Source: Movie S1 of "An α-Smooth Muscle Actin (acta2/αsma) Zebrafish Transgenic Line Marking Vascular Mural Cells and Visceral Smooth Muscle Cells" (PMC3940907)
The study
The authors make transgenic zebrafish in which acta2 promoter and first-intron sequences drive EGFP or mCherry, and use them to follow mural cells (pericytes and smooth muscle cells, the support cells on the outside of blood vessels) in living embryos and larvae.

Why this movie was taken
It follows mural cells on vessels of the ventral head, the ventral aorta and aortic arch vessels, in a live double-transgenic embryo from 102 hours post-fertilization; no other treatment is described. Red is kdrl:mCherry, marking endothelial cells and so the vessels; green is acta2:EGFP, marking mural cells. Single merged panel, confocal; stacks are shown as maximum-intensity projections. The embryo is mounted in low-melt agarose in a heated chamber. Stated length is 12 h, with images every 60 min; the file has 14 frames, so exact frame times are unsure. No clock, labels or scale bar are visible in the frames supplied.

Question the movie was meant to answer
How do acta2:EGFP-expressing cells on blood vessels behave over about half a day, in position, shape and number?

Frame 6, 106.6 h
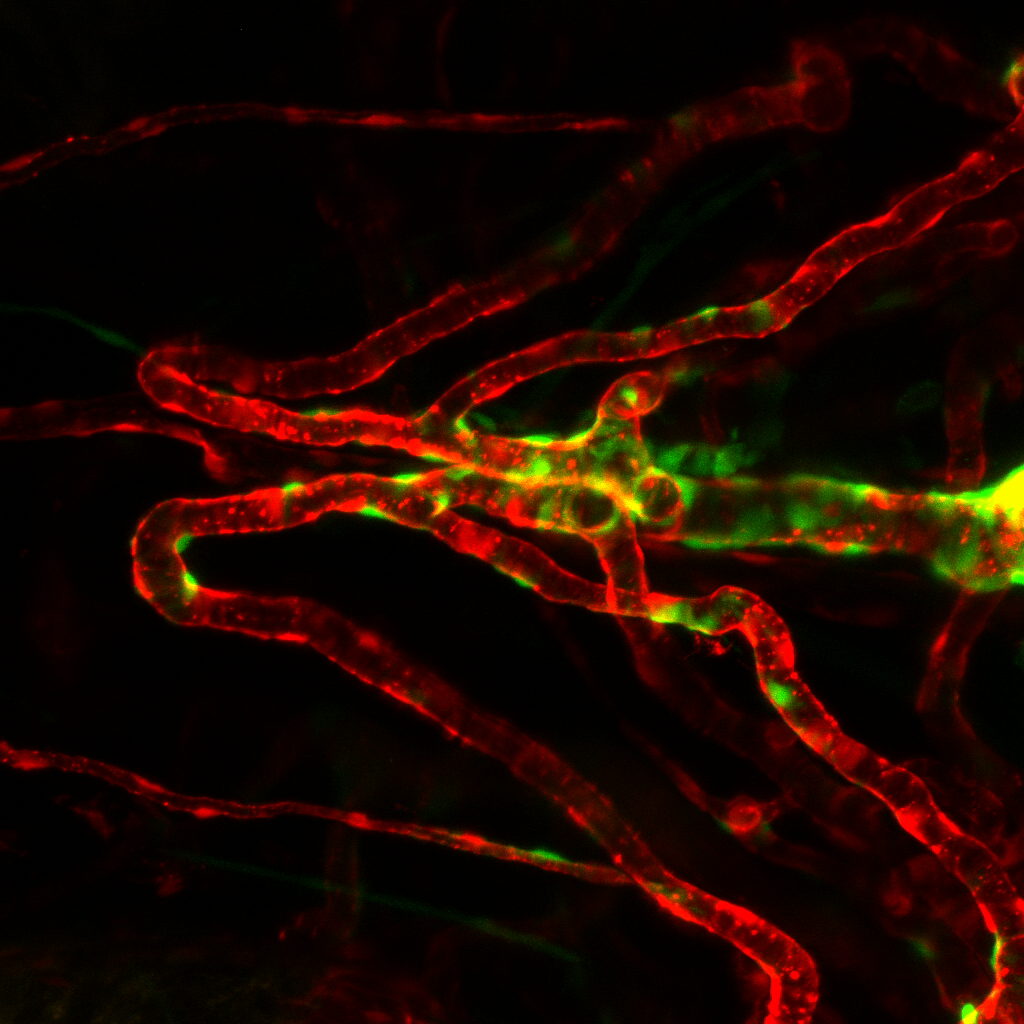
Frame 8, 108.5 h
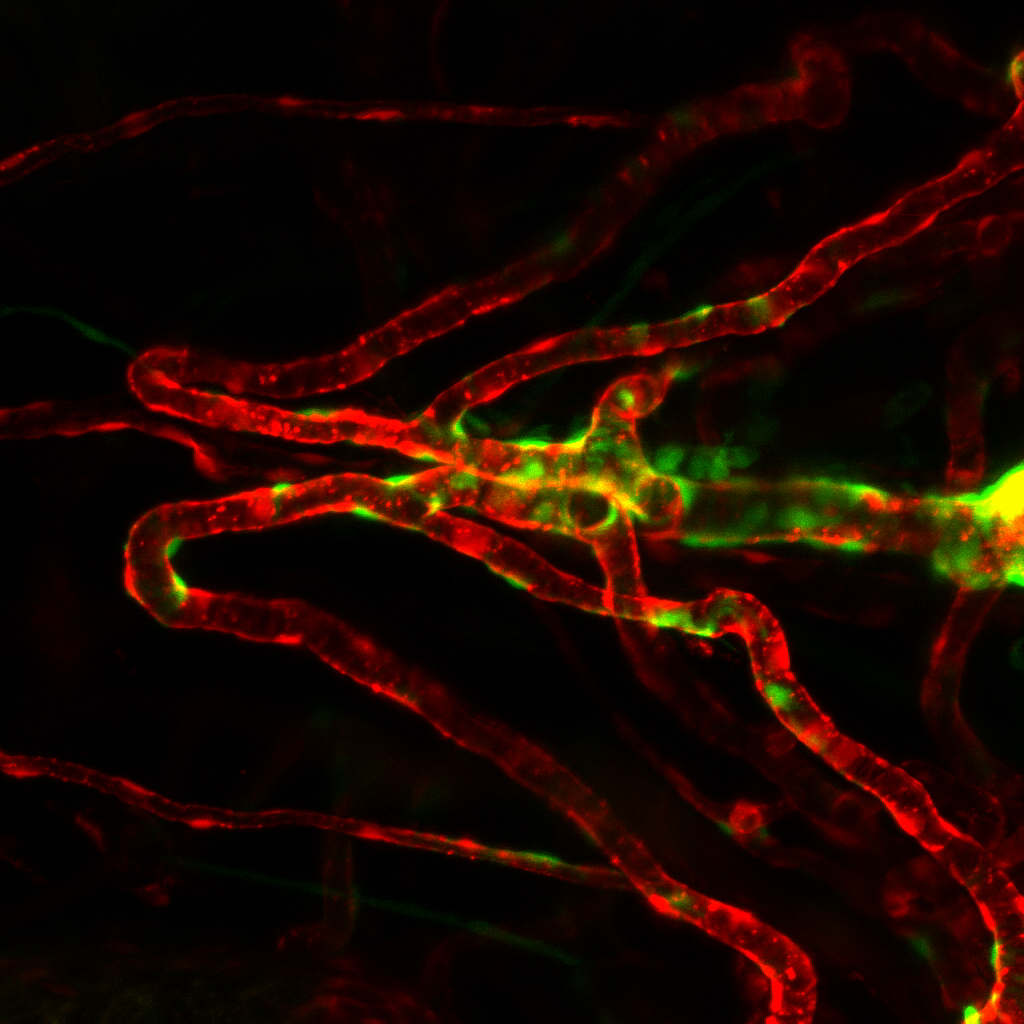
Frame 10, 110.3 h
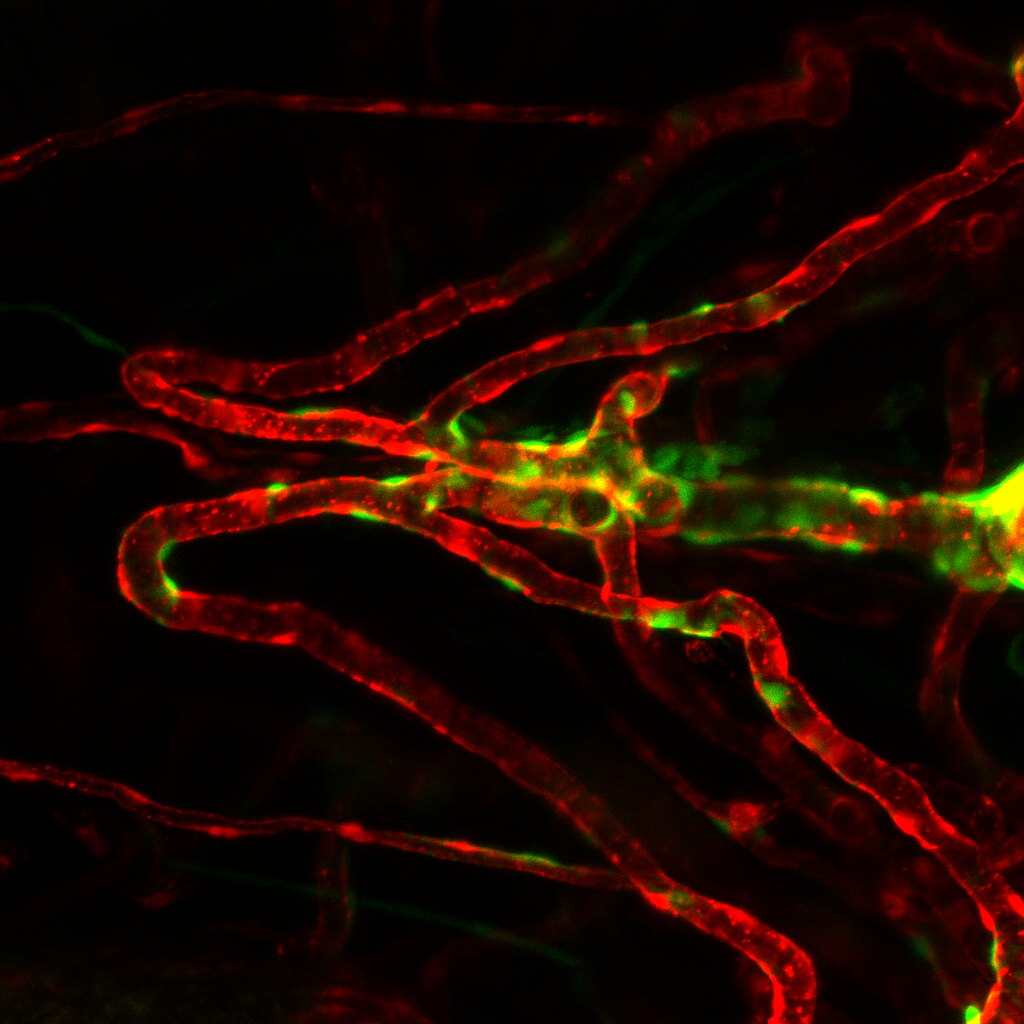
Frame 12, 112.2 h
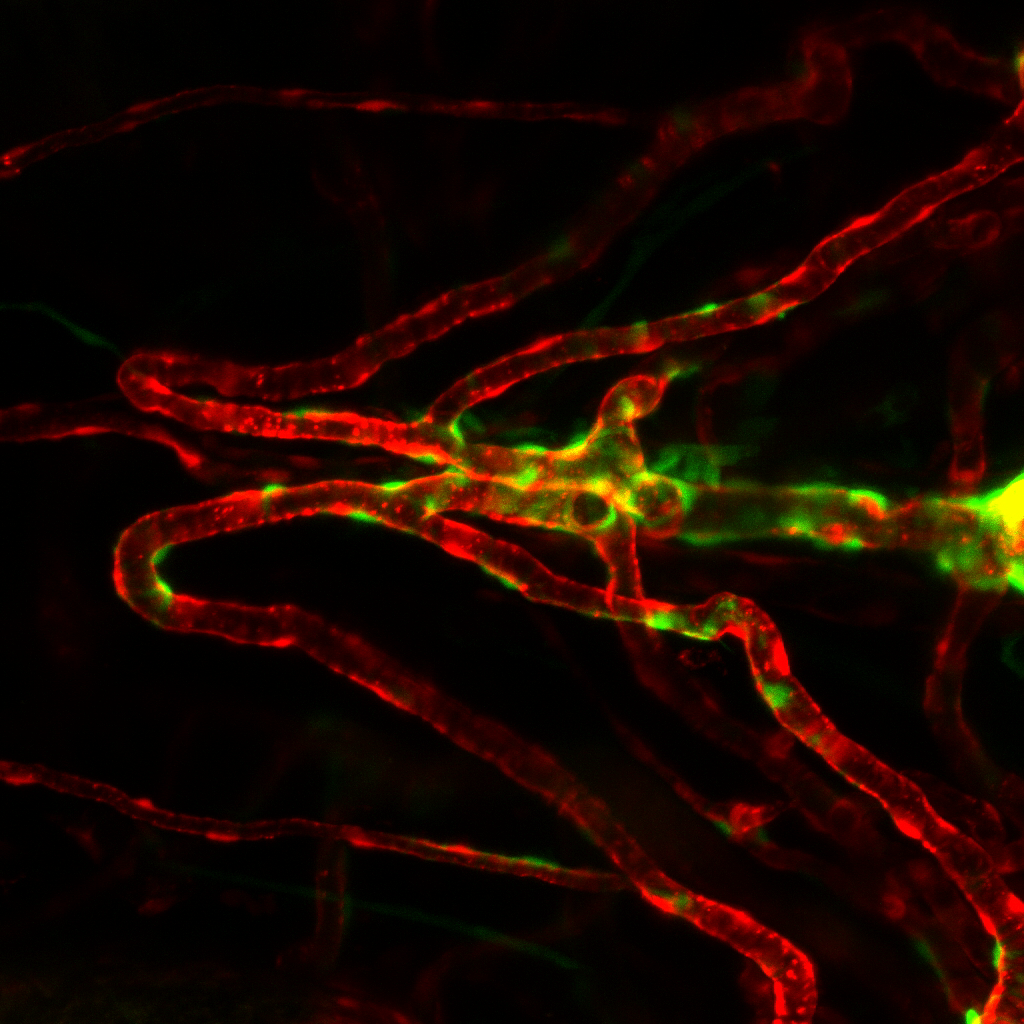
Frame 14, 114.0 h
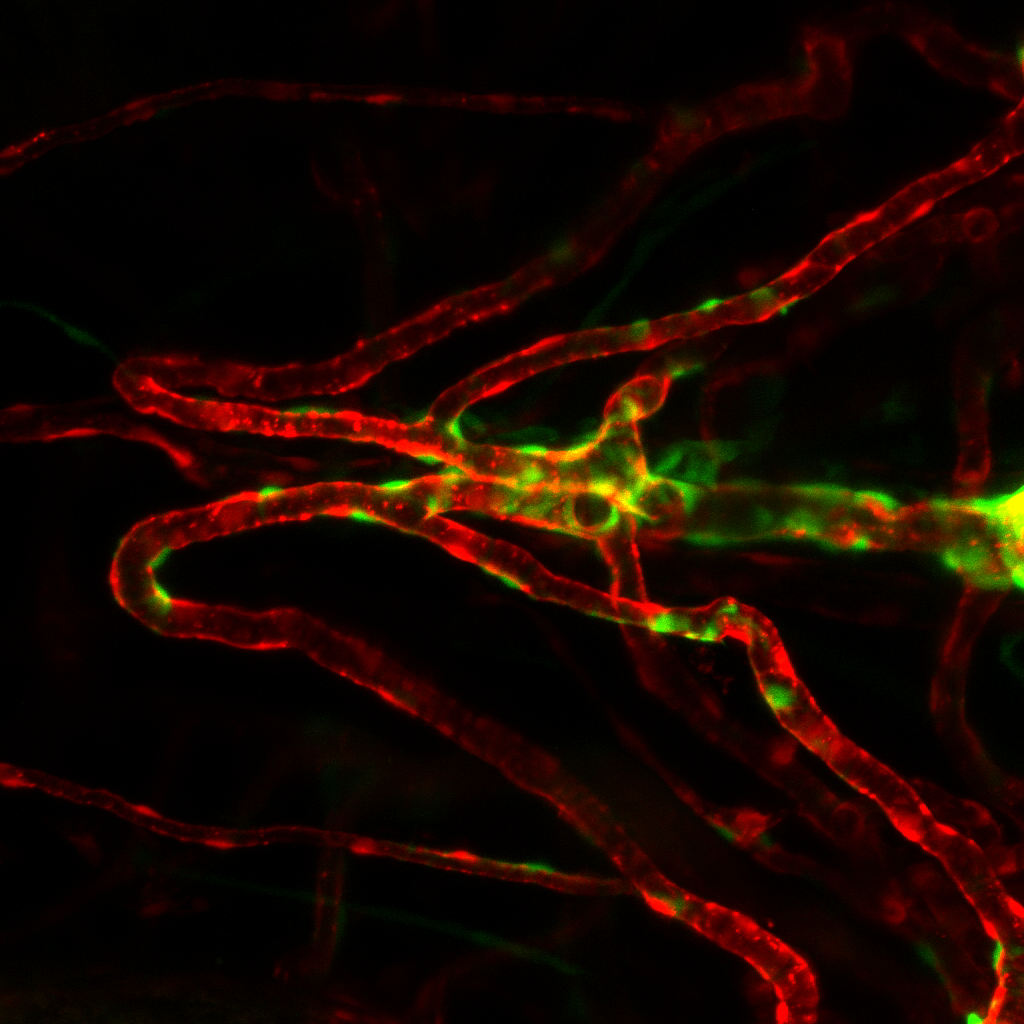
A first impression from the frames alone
Local, persistent rise of acta2:EGFP at the crest of an arch bend. Seen: a stretch with only diffuse EGFP gains a compact bright spot that persists and strengthens, while cells beside it change little. Established: EGFP reports promoter activity, and stable EGFP integrates slowly. Inference: appearance of a spot within about an hour fits gathering of existing cytoplasm or a cell turning better than transcription alone; local flow or wall strain at the bend could be the trigger. A newly differentiated cell remains possible.

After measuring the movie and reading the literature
A small bright bead forms on an artery
In one living zebrafish larva, a small bright bead appeared within about an hour on the thin extension of a labelled support cell at an artery bend and stayed at least three hours; whether material moved there or the extension merely turned cannot be told from flattened images.

The decisive tests, single z-slices and a membrane or nuclear label, are not in this file. The cause of the spot, and even whether material moved, therefore stays open.

What is seen is firm. At the crest of a bend in one arch artery, between two EGFP-bright mural cell bodies, a compact spot rises from 63-90 in frames 2-10 to 129-181 in frames 11-14. The upstream body dims slightly and the downstream one is level. Among 65 followed spots it rises most, 2.16-fold; the median spot does not change at the onset. Four of 65 rise at least 1.5-fold, and by eye two of these are compact beads on processes. The first reader's wording needs correcting: the onset is frame 11, and a fan of processes, apparently from the upstream cell, covers the crest from the start. At about 4 by 2.6 um the bead is much smaller than a cell body, so a new cell is unlikely.

The reader proposed gathering of existing cytoplasm or a cell turning. I first favoured condensation of the crest flap. A fixed-threshold test went against that: the lit area at the crest does not collapse, the rings around the spot do not lose light, and the inner flap and arms brighten too. What remains is transfer from further upstream: the distal part gains 20.5k net while the upstream cell loses 16.7k. That match is suggestive only, because the upstream body is saturated, was already dimming, and sums over a maximum projection do not conserve material.

Turning or a depth change is nearly as plausible. The brightest point shifts about 5 px inward from the outline at the onset, with a strip of loss just outside it, though the wall and arms move 0.4 px or less. The second bead, on another arch vessel, bulges visibly off the wall over frames 8-14, which is harder to explain by brightness alone; the soma beside it also dims by 29 %, so depth change is not excluded there either. It is not at a sharp crest, so a bend-specific trigger has no support; flow was not tested.

The paper uses this movie to call mural cells stable "for the most part"; Fig 9 leaves this bend outside its insets. Process remodelling with fixed somata is known for pericytes. What is left as new is a persistent bead at two sites in one embryo: real, local, and of low to modest interest.

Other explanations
1. Projection, orientation or depth change of the process, about 33 %. For: brightest point moves from 5-7 to 11-12 px inside the outline between frames 9-10 and 11; a loss strip lies directly outside the gain; nearby flap and arms also brighten; vessel narrows from 44-45 to 40-41 px over the movie; z step 1-3 um. Against: residual shift of red outline and green arms at that step is 0.4 px or less; downstream soma unchanged. Not excluded.
2. New acta2:EGFP expression, in this cell or a newly differentiating one, about 11 %. For: distal signal rises (66-72k to 81-93k) and is not drawn from the adjacent crest. Against: subcellular size, existing EGFP process, step in about an hour.
3. Beading or blebbing from imaging stress, about 8 %. For: both beads grow late in a 12 h session. Against: only 2 of 65 spots; no fragmentation seen. No unilluminated control.
4. Flow or bend strain as trigger: untested; the second bead is not at a sharp crest, but 2 beads cannot settle it.
5. Gain, bleaching, drift, saturation or repeated frames: rejected.

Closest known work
Nearest opened: PMC6057109 (opened in passages), review: pericyte processes in adult mouse cortex extend and retract over days while somata stay fixed; cites Ando 2016 for zebrafish pericytes extending and contracting long processes. Same: process change with a fixed soma. Different: mostly capillary pericytes, days, no bead.
PMC8537713 (opened in passages), review: mural cells on zebrafish cerebral-base vessels change from pericyte-like to smooth-muscle-like shape. Different: whole cell, brain, before acta2 expression.
PMC3940907 (opened in passages): same movie, claims stability.
PMC11236418 (opened in passages): flow and acta2 differentiation on circle of Willis arteries; bears on the trigger only.
PMC6391022 (opened in passages): germ-cell blebs fill by cytoplasm redistribution in seconds; mechanism analogue in another cell.
PMC4852519 (Ando 2016): tried, not in the open collection, so unchecked.
What is left as new: a persistent small bead on an acta2-positive process of an arch artery, 2 sites in 1 embryo.

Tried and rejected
Condensation of the crest flap, my first reading: a fixed-threshold test did not support it. The half-maximum narrowing of a check was a relative-threshold effect in part and is withdrawn as evidence. Global gain or focus change: rejected. Saturation at the spot: rejected. Bleaching: wrong direction. Repeat candidates (507,510), crowded, (445,446), tracking drift onto a neighbour, and (328,607), faint with no net rise, were not counted. Conserved total: gain and loss nearly balance, but saturation and projection make this weak. In frame 8 the fixed search box of a check picked a lower process; the outline-following measure of a check replaced it.

